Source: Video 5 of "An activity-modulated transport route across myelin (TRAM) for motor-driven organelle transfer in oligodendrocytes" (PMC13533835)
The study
A myelin sheath is mostly compacted membrane, but cytoplasm-filled spaces remain at its edges: inner and outer tongues, and paranodal loops at each end. These spaces contain microtubules and organelles. The authors image oligodendrocytes in mouse cultures and in live mice to ask whether these organelles are developmental remnants or have a function.

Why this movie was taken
It belongs to the live imaging of peroxisomes in myelinating cultures made from embryonic mouse spinal cord, where oligodendrocytes wrap axons. White is tdTomato, induced by tamoxifen in only some oligodendrocytes, filling their cytoplasm. Green is mEos2-PTS1, marking oligodendrocyte peroxisomes; it can bleed into the tdTomato channel. Axons are not labelled. The culture is probably untreated, but the caption does not say. Single panel, probably one focal plane on a spinning disc confocal, so objects may leave focus. One frame every 10 s; the clock runs from 00:00:00 to 00:09:30. No scale bar or structure labels.

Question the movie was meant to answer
Do peroxisomes within the tdTomato-filled spaces change position over about ten minutes, and if so, which, where and in what manner?

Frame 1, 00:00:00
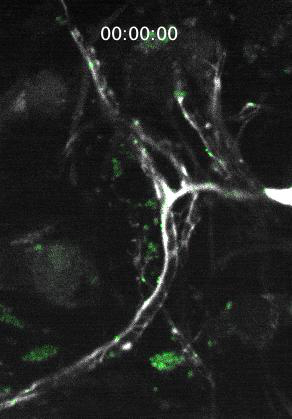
One oligodendrocyte is supplying several myelinating branches from a single cell body, probably the saturated tdTomato mass at the edge of the field. Its thick primary process forks, and the branches continue as long, often paired thin tracks. These are probably the cytoplasm-filled tongues and paranodal loops of sheaths, dark between them where compact myelin and the unlabelled axon would exclude tdTomato, although neighbouring processes could look similar. The upper branch stops abruptly in a brighter end where its tracks meet, which fits a paranode: the stack of cytoplasmic loops that closes a sheath.

Peroxisomes break down very-long-chain fatty acids and help make plasmalogens, the ether lipids abundant in myelin. In other mammalian cells most peroxisomes jitter in place, while a few are carried by kinesin or dynein along microtubules. Sheath channels contain microtubules too, so the experiment asks whether peroxisomes there stay put or travel.

At this moment mEos2-PTS1 marks discrete peroxisomes strung sparsely along the branches: one in the upper branch's far segment, a short row on a thin branch near the cell body, others along the long curved branch, and faint ones on the primary process. Bright tdTomato may hide more. A broader patch caps the thin branch and spills past its edges, so it is probably a cluster, perhaps partly another cell's. Many puncta lie outside the labelled cytoplasm and probably belong to oligodendrocytes that did not recombine. A single frame shows where peroxisomes are, but not which of them move.

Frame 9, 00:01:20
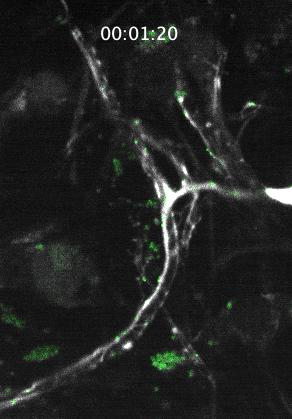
One peroxisome in the far segment of the upper sheath-like branch is being transported, while most of its neighbours stay put. Over the first 50 s this mEos2-PTS1 punctum moves along one tdTomato-filled track without turning back, heading away from the labelled cell body if the branch joins the fork through its dim stretch. It advances unevenly, almost stopping between 20 and 30 s and then running faster into the base of the branch's bright end, the probable paranode.

Such a persistent one-way run is hard to explain by diffusion and fits motor transport along microtubules. Kinesin is a reasonable guess, but microtubule polarity here is unknown, so dynein remains possible. By 01:00 only a faint spot remains at the end's near edge. The cytoplasm stops there, so the peroxisome more likely entered the loops and passed out of focus, around the axon, than travelled beyond the tip. A weaker spot was already at that edge during the run, however, so a second peroxisome may live there.

By contrast, the puncta near the fork, on the thin branch and at its far end hold roughly the same positions. The whole culture drifts by less than a pixel in this time, so drift does not explain the run.

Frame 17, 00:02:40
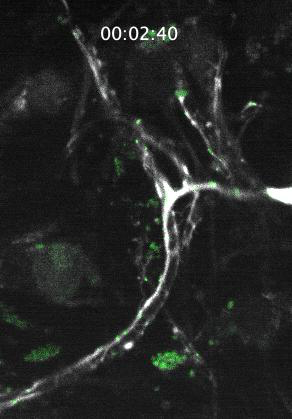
A peroxisome keeps reappearing in the upper branch's bright end, as expected if the earlier traveller is now moving among paranodal loops that wind around the axon. An mEos2-PTS1 punctum shows faintly toward the outermost edge at 01:30, brightly near the side where the traveller arrived at 01:40 and 01:50, is missing from 02:00 to 02:20, and returns at 02:30 slightly farther back from the tip. The tdTomato-filled end stays visible throughout, so the organelle itself is probably passing through the imaged plane and out again. Different peroxisomes taking turns would look the same.

Most other peroxisomes in the labelled oligodendrocyte are holding their places. mEos2-PTS1 puncta on the thick primary process, where the upper branches meet and at the thin branch's far end keep their positions relative to the cytoplasm, and the row on the thin branch shifts only slightly. Such restricted movement fits organelles that are tethered, crowded or simply not engaged by active motors, though these frames cannot separate those states. So far, one peroxisome-sized site in the paranode-like end is dynamic against a largely stationary population.

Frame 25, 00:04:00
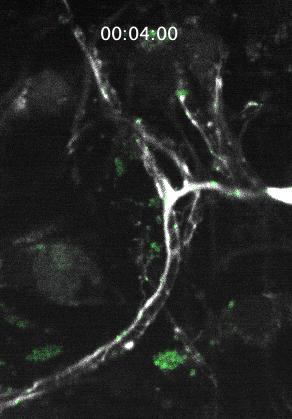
Two sites show active peroxisomes while the rest stay in place. In the upper branch's paranode-like end, mEos2-PTS1 signal reappears at 03:00 stretched across the end toward its opposite side, is bright near the middle at 03:10, and has faded at the first side by 03:20. This sideways spread, across rather than along the branch, is what a peroxisome following loops around the axon would give, though two neighbours lighting up in turn cannot be excluded.

Below the fork, a peroxisome shows from 03:10 among the fine tdTomato-filled tracks beside the thick descending branch. It is still there at 04:00, having shifted back and forth between two spots about its own width apart. It may have been carried in by a motor and then paused, but its approach is not visible, so entry from another focal plane is equally possible.

Peroxisomes on the primary process, at the upper branches' meeting point, on the long curved branch and at the thin branch's far end keep their places, and the row on the thin branch makes no clear net progress. One on the primary process has become much brighter without moving, probably by coming into focus. Four minutes in, most look like stable residents rather than slow drifters.

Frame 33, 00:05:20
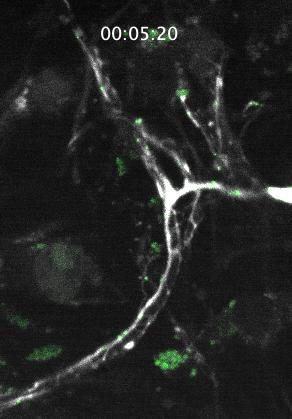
The peroxisome below the fork turns out to have been a temporary resident. It is bright on its fine tdTomato-filled track at 04:10 but gone at 04:20, so it stopped for at least a minute. Its track remains visible, so a sudden whole-field focus shift is unlikely. A motor probably re-engaged and carried it off within 10 s, but its path is unseen, and it could also have slipped slightly in depth or been hidden by the bright thick branch.

In the upper branch's paranode-like end, an mEos2-PTS1 punctum sits at the edge opposite the arrival track at 05:00 and 05:10, then a weaker one is back at the arrival side at 05:20. A peroxisome may again have crossed the loops, within 10 s, although two organelles alternating in focus could mimic this. Farther back in the same branch, a diffuse signal already present at 04:00 sharpens into a clear punctum by 05:20 in nearly the same place, so this peroxisome probably came into focus rather than being delivered.

The row on the thin branch fades as a neighbouring process sharpens, so the imaged depth or the tissue's tilt is slowly changing. Peroxisomes on the primary process, where the upper branches meet and at the thin branch's far end still hold their places.

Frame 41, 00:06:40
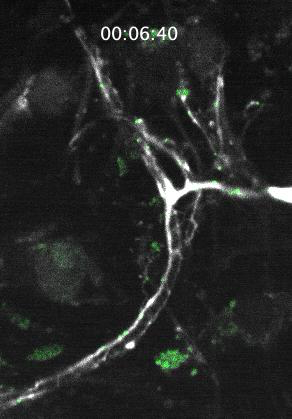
Peroxisomes in this oligodendrocyte remain mostly in residence. The mEos2-PTS1 punctum in the far segment of the upper branch stays on its tdTomato-filled track through 06:40, creeping toward the branch's end by only about half its own width. Such slow movement fits an organelle that is tethered or only weakly pulled rather than one on a sustained run. Its neighbour in the paranode-like end is no longer evident, with no exit path to follow.

One peroxisome newly appears at 06:40, on a small curved side process beside the arm that joins the fork to the upper branches' meeting point; none was evident there at 06:30. A motor could have carried it there within 10 s, but one frame gives no direction, and entry from another depth would look the same.

Peroxisomes on the primary process, at the meeting point, on the long curved branch and at the thin branch's far end hold position, consistent with prolonged anchoring or motor inactivity. Some grow brighter while unlabelled cells' peroxisomes beside the fork grow dimmer, so gains and losses of signal alone are weak evidence of transport during this slow change in depth.

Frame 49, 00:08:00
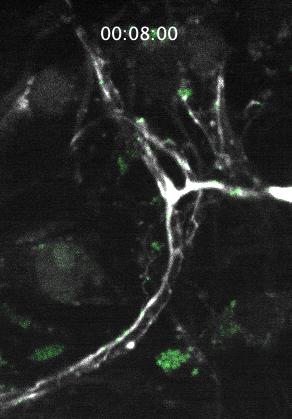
A second directed run is under way, and this peroxisome is coming back from the upper branch's paranode-like end toward the fork. A dim mEos2-PTS1 punctum, just behind the end at 07:10, appears progressively farther along the tdTomato-filled branch at 07:30 and 07:50, on nearly the stretch used by the outward traveller. The study's close-up of the same branch shows it leaving the end's edge opposite the arrival side from about 06:40. It moves at roughly half the outward run's average speed, with pauses, and fades in alternate frames without turning back.

Runs in both directions suggest that this channel either has microtubules of mixed polarity or uses both kinesin and dynein. It could be the first traveller returning after passing through the loops, but it is dimmer and was not followed continuously.

Ahead of it, the resident in the far segment creeps slightly the other way, toward the end. The peroxisome on the small side process beside the arm stays there too, shifting back and forth over about its own width. Those on the primary process, at the upper branches' meeting point and at the thin branch's far end stay put. Because the tracks keep their layout, the run belongs to the organelle, not to the tissue.

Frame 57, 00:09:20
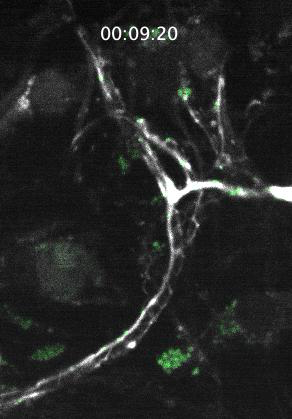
The returning peroxisome meets the resident in the upper branch's far segment and stops. At 08:10 two mEos2-PTS1 puncta are still separate on the tdTomato-filled track, the traveller having continued away from the paranode-like end. At 08:20 only one broad signal lies between their last positions, and from 08:30 to 09:20 a single punctum holds place slightly nearer the end than the resident had been. The two have probably come too close together to resolve. A tether, crowding or loss of motor engagement could hold them there, but neither contact nor fusion can be told from this image, and one may have left focus.

Peroxisomes on the primary process, at the upper branches' meeting point and at the thin branch's far end keep their positions. The one on the small side process beside the arm is missing at 09:00 but back at 09:10 in the same place. The thin branch's row is now too faint to follow.

The movie therefore shows a mixed population: mostly long-term residents, with runs both into and out of a probable paranode. Such traffic could share a few peroxisomes between the loops and the rest of the sheath, but that function is a guess.

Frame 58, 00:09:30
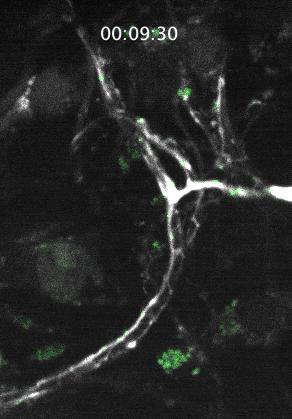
The oligodendrocyte's peroxisomes are still mostly held in place in the movie's last 10 s, with no new directed run. The mEos2-PTS1 puncta on the primary process, at the upper branches' meeting point and at the thin branch's far end keep their positions. The signal where the returning peroxisome met the resident, in the far segment of the upper branch, brightens without moving, consistent with two organelles sharing one unresolved spot, though a small change in depth would do the same.

Two other changes are probably flicker rather than transport. The peroxisome on the small side process beside one arm above the fork is visible at 09:20 but not at 09:30, just as it was missing at 09:00 and then returned. On the thick descending branch, signal just below the fork weakens while a spot farther down shows, but both were visible together several times in the preceding minute, so one did not simply run to the other. Small movements in depth, or bright tdTomato hiding weak mEos2-PTS1, would explain both.

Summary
One oligodendrocyte extends several tdTomato-filled, sheath-like branches containing sparse peroxisomes. From 00:00 to 00:50, one mEos2-PTS1 punctum ran unevenly but without reversing through the far segment of the upper branch and into its bright end, probably a paranode. From 01:30 to 05:20 peroxisome signal came and went inside that end, at one side and then the other, as expected for an organelle passing among loops around the axon. A dimmer punctum then made a second run, out of the end and back toward the fork, clear from 07:10 to 08:10. It met a resident peroxisome in the far segment and the two became one unresolved spot by 08:30. Another peroxisome stayed below the fork from 03:10 to 04:10 and was gone at 04:20.

Peroxisomes on the primary process, where the upper branches meet and at the thin branch's far end stayed throughout, although the last is a broad cluster that may include another cell's. The far-segment resident crept toward the end by about one and a half of its own widths. The row on the thin branch faded after about 04:10 and cannot be followed to the end.

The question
Yes, some change position. Two directed runs, one each way along the far upper branch, are best explained by motor transport. Most other visible peroxisomes hold position relative to their cytoplasm; in other cultured mammalian cells only about 5% moved in a microtubule-dependent manner (PMC5888202). Passage through the paranodal loops between the runs is likely, and another recording from the study shows a peroxisome crossing such an end, but one organelle was not followed continuously here. Slow whole-field drift is too small and steady to explain the runs. A gradual change in depth makes other appearances and losses weak evidence. One cell, probably one plane and 10 s sampling leave the mobile fraction uncertain, and without a scale bar true speed is unknown. Axons and myelin are unlabelled, so the exact compartment is unconfirmed.

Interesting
1. Peroxisomes may circulate through a paranode: in along one side, around the loops, and out from the other. Moderate confidence in the two runs, lower that one organelle made both, since the second was dimmer and a weak spot was already at the end. Photoconvert a single mEos2-labelled peroxisome before it enters and follow it in fast volumes with a paranodal marker.

2. The same stretch carried peroxisomes both ways. Oligodendrocytes can nucleate microtubules at Golgi outposts away from the cell body (PMC7540923), so polarity cannot be assumed. Moderate confidence in the opposite directions, low in the mechanism. Label growing microtubule ends and test kinesin and dynein separately.

3. The returning peroxisome stopped where a resident sat, and the resident had been creeping toward it. This may be a docking or crowding site. Low confidence, from one meeting; higher resolution should tell contact from overlap, and repeated runs should show whether stops recur there.

